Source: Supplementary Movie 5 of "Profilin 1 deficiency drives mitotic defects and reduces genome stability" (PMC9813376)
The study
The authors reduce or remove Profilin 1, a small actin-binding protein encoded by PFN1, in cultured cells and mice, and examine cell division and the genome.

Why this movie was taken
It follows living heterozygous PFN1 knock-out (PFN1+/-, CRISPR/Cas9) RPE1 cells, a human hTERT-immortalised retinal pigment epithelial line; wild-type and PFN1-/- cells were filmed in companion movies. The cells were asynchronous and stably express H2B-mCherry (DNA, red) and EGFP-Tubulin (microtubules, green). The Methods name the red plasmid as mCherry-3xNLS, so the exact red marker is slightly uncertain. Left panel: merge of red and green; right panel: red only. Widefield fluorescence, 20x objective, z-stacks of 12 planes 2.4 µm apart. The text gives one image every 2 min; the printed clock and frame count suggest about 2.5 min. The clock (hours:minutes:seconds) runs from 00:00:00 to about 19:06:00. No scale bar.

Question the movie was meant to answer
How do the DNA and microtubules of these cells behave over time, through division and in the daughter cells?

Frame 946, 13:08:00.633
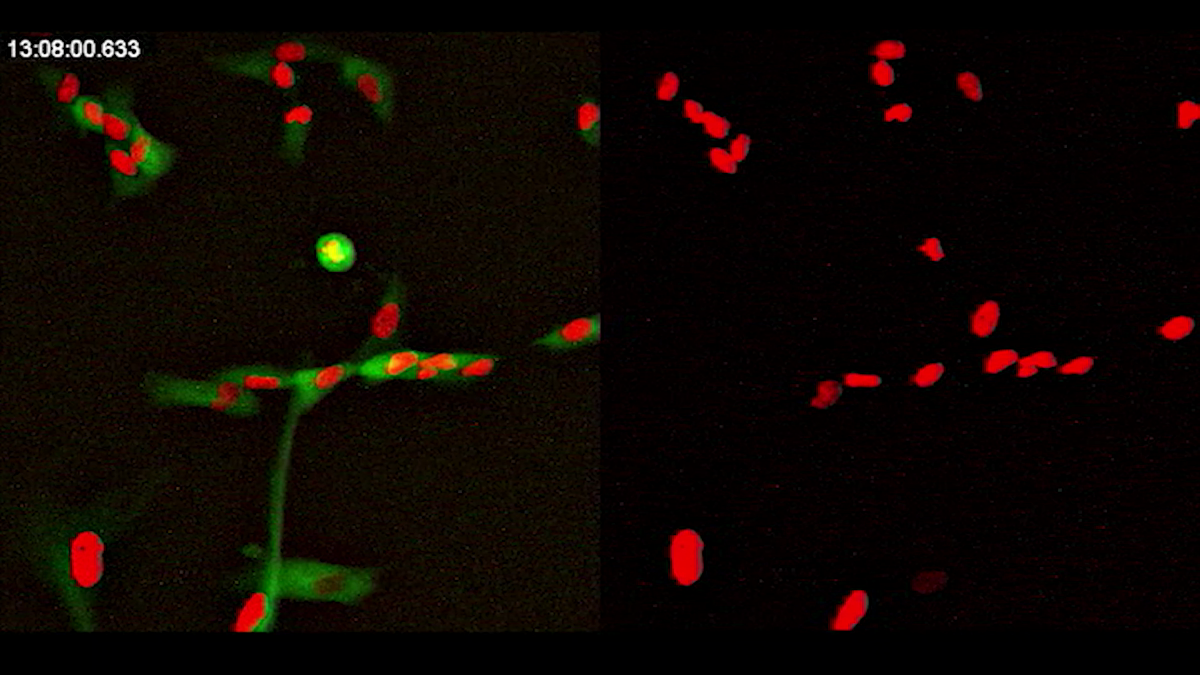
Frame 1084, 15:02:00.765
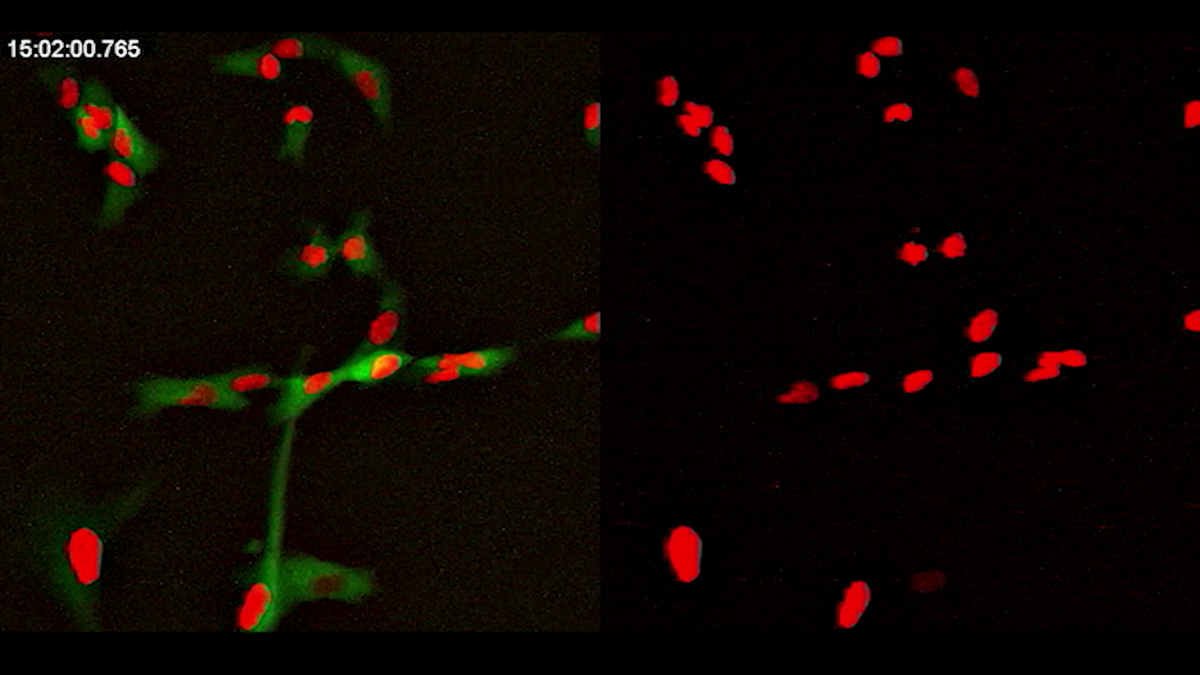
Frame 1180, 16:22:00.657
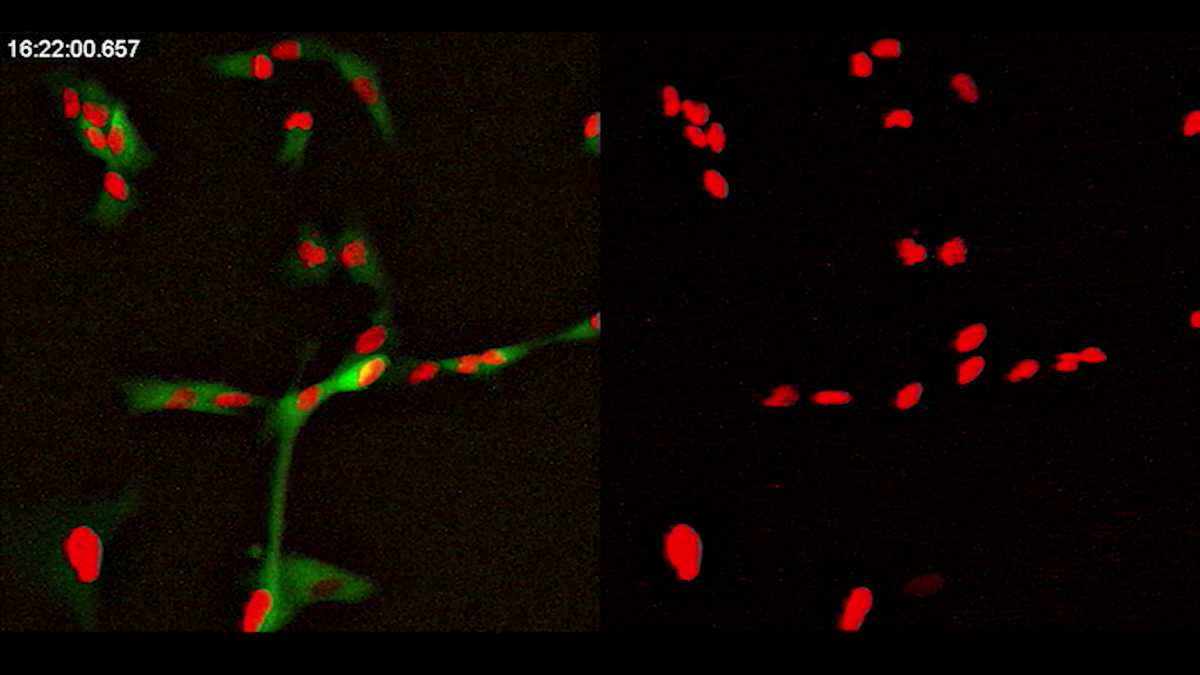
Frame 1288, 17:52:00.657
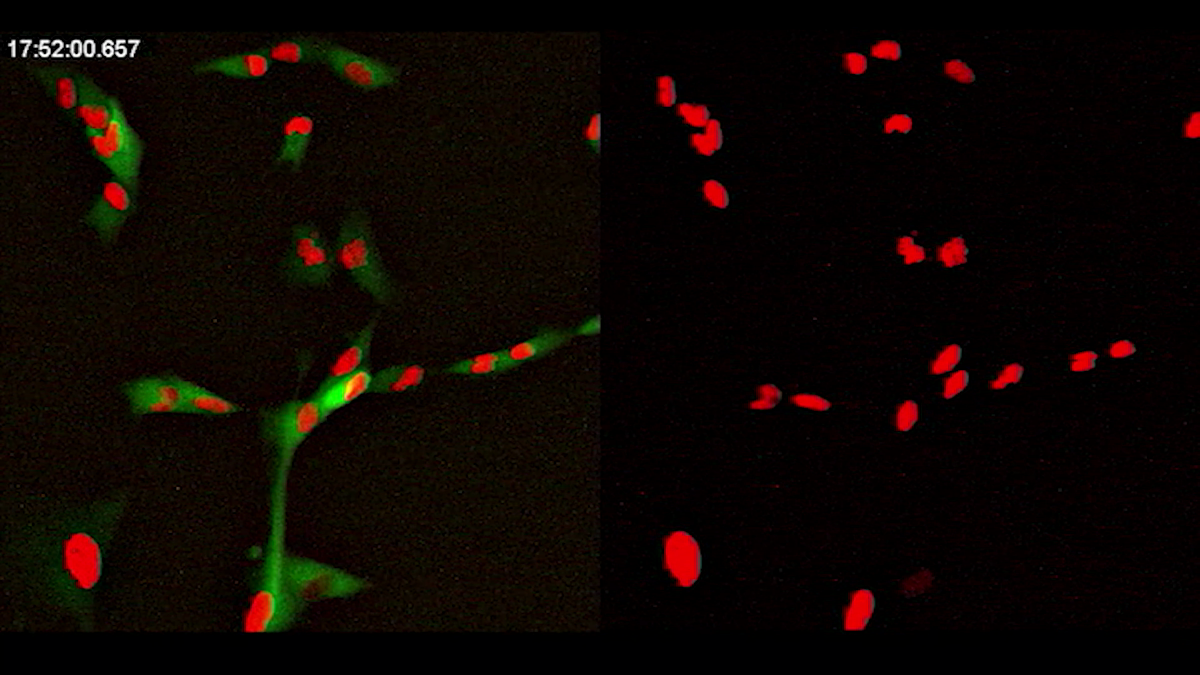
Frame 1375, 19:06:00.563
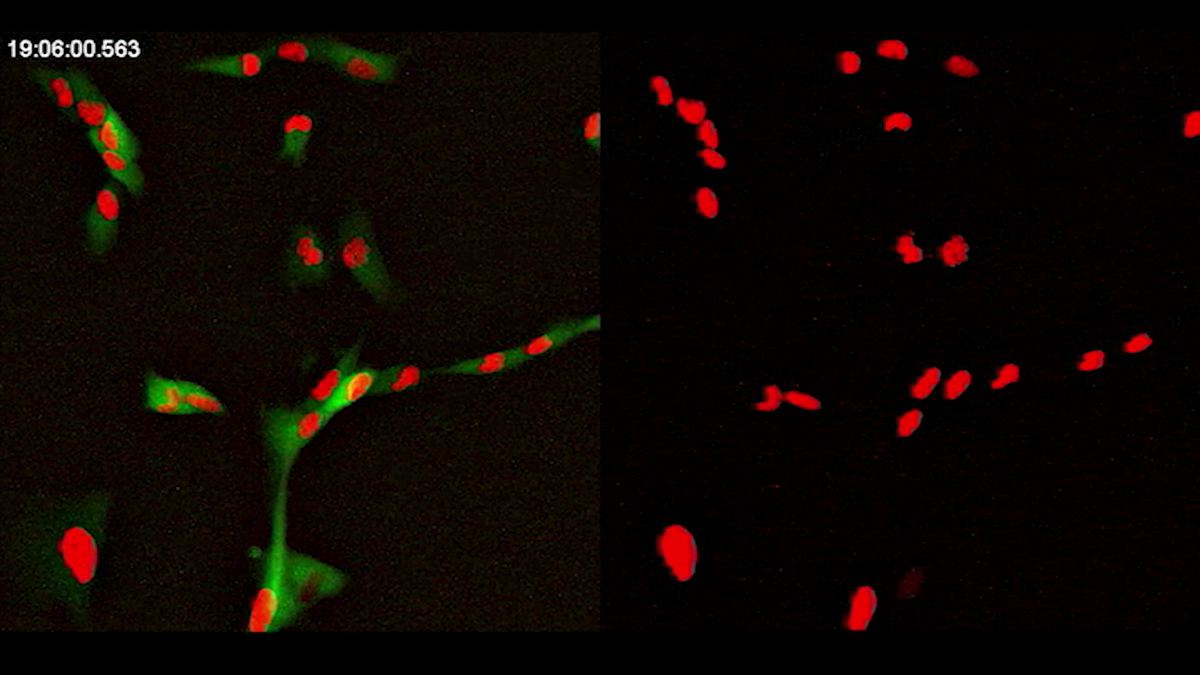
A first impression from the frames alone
A chromatin bridge lasts more than five hours between daughters that hardly move. Frames: a thin H2B strand joins the two masses as they part, and a faint beaded strand is still seen late in the film. The two nuclei stay close together while nearby nuclei travel, separate and swap order. Knowledge: in other RPE1 work bridges can persist into interphase and need actomyosin force to break (PMC7347108). Inference: reduced actin assembly could lengthen bridge life by weakening the pull, or the tether and failed abscission could themselves stop the cells moving. These predict opposite causal directions.

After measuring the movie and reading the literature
Chromosome bridge lingers between two slow sister cells
In one dividing cell with half the normal PFN1 gene dose, a thread of DNA joined the two daughter nuclei for about 1.7 hours and perhaps until filming ended over five hours later, which is not unusual because such threads typically last about ten hours in this cell line with normal profilin.

Untested first: bridge lifetime by genotype, laser cutting and raw z-planes are all needed for the first reader's claim and none is available here. This is one bridge in one pair.

The fourth dividing cell of this PFN1+/- movie begins mitosis at about 09:14 and enters anaphase only at about 13:35. As the chromatin masses part, a thin histone-marked strand joins them and a separate fragment lies above the left one. The strand is seen in both the red panel and the separately drawn merge, so the early bridge is real.

How long it lasts is less sure. I measured the strongest unbroken path between the nuclei in averaged frames, and did the same for other close nuclei in four movies. All 8 windows to frame 1108 (about 15:21) are clear, giving about 1.7 h. The red signal then falls to 2.5-9 and at two windows equals static unbridged pairs; later it is mostly 8-16. That late signal overlaps moving horizontal pairs, only 4 of 12 late windows pass their 90th percentile, and the merge signal is no higher than theirs. Late averages show two faint rungs, not one beaded thread. Survival to the end of filming is possible (0.4) but not shown.

The sisters have the two lowest displacements of 23 tracks, 2.1-2.2 px per hour against a median of 7.3, but 9 of the other 21 move only 2.8-4.5 px per hour without a visible bridge. The sisters also drift apart slightly, from about 36 to 45 px. In a PFN1-/- movie, beads of chromatin lie between nuclei that travel apart. Stillness therefore does not need a tether; whether this bridge held these cells is untested, as is any effect of the very long mitosis.

The source paper already names this bridge (13h:42') and its micronucleus, and describes another from 05h:24' to 10h:52'. It counts bridges in all genotypes and shows one PFN1-KO bridge breaking within minutes. I found no lifetime or motility measurement. In RPE1 cells with normal profilin, bridges have a median lifetime of about 10 h, break when actomyosin stretches them, and rarely break when kept short or in poorly motile lines (PMC7347108). A short bridge of up to 5.4 h between slow cells fits that without a profilin effect. Abstracts also say that actin stabilises bridges, so even the sign of a profilin effect is open.

I commit to an ordinary bridge of ordinary duration (0.75). Prolongation by halved profilin is untested, not refuted.

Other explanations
1. Bridge breaks or thins out at about 15:34-16:24 and the later rungs are halo or nuclear tips. For: red path 2.5-4.0, two rungs, merge signal no higher than in moving horizontal pairs. Against: 11 of 12 late red windows are 8 or higher, static controls mostly near 1. 0.45 (overlaps the best explanation).
2. Reduced actin assembly weakens the pull and prolongs the bridge. For: Latrunculin A abolishes breakage in RPE1. Against: 5.4 h is below the reported median and the film ends; a PFN1-KO bridge broke within minutes. The needed test, lifetimes in all genotypes, cannot be run here. 0.07.
3. The tether stops the cells moving. Against: 9 of 21 other tracks are nearly as still without a visible bridge; in Movie 7 nuclei part while beads lie between them, though the H2B there is not continuous; published bridges exceed 100 µm as cells migrate. Laser cutting is needed and cannot be run. 0.07.
4. The long mitosis (about 09:14 to 13:35) leaves sluggish daughters. Untested. 0.3 as a cause of the stillness.
5. Failed abscission. Tubulin in the gap fades from bright at 1012-1060 to near background by 1300-1375; this does not favour a broad cytoplasmic link but cannot time abscission. 0.15.

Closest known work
PMC7347108 (opened, passages): same cell line; median bridge lifetime about 10 h; breakage needs actomyosin and extension; short bridges and bridges in slow cells rarely break. Differs: induced bridges, normal PFN1, GFP-BAF marker, hundreds of bridges. Left as new: only that one possible example exists in a PFN1+/- cell. PMC12940321 (opened, word search without a match for profilin; abstract): actin polymerisation stabilises bridges. Abstracts only: PMC8505897, bridges may break in mitosis or stay unbroken until interphase; PMC12528419, bridged nuclei are under actin/LINC tension and actin patches prevent breakage.

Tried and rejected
Single-panel compression artefact for the early strand: rejected by the merge panel. First gap-maximum metric was contaminated by halos of horizontally adjacent nuclei, so the connecting-path value in averaged frames replaced it; that metric still overlaps moving horizontal pairs. Movie 7's lower dividing pair showed no visible H2B bridge even at gain 8, so I could not match the paper's 05:24-10:52 bridge to one pair and cite it from the legend only. Automatic tracks of division-2 and -3 sisters mixed neighbours; the division-3 daughter was identified by position. No pixel size, so speeds stay in px.

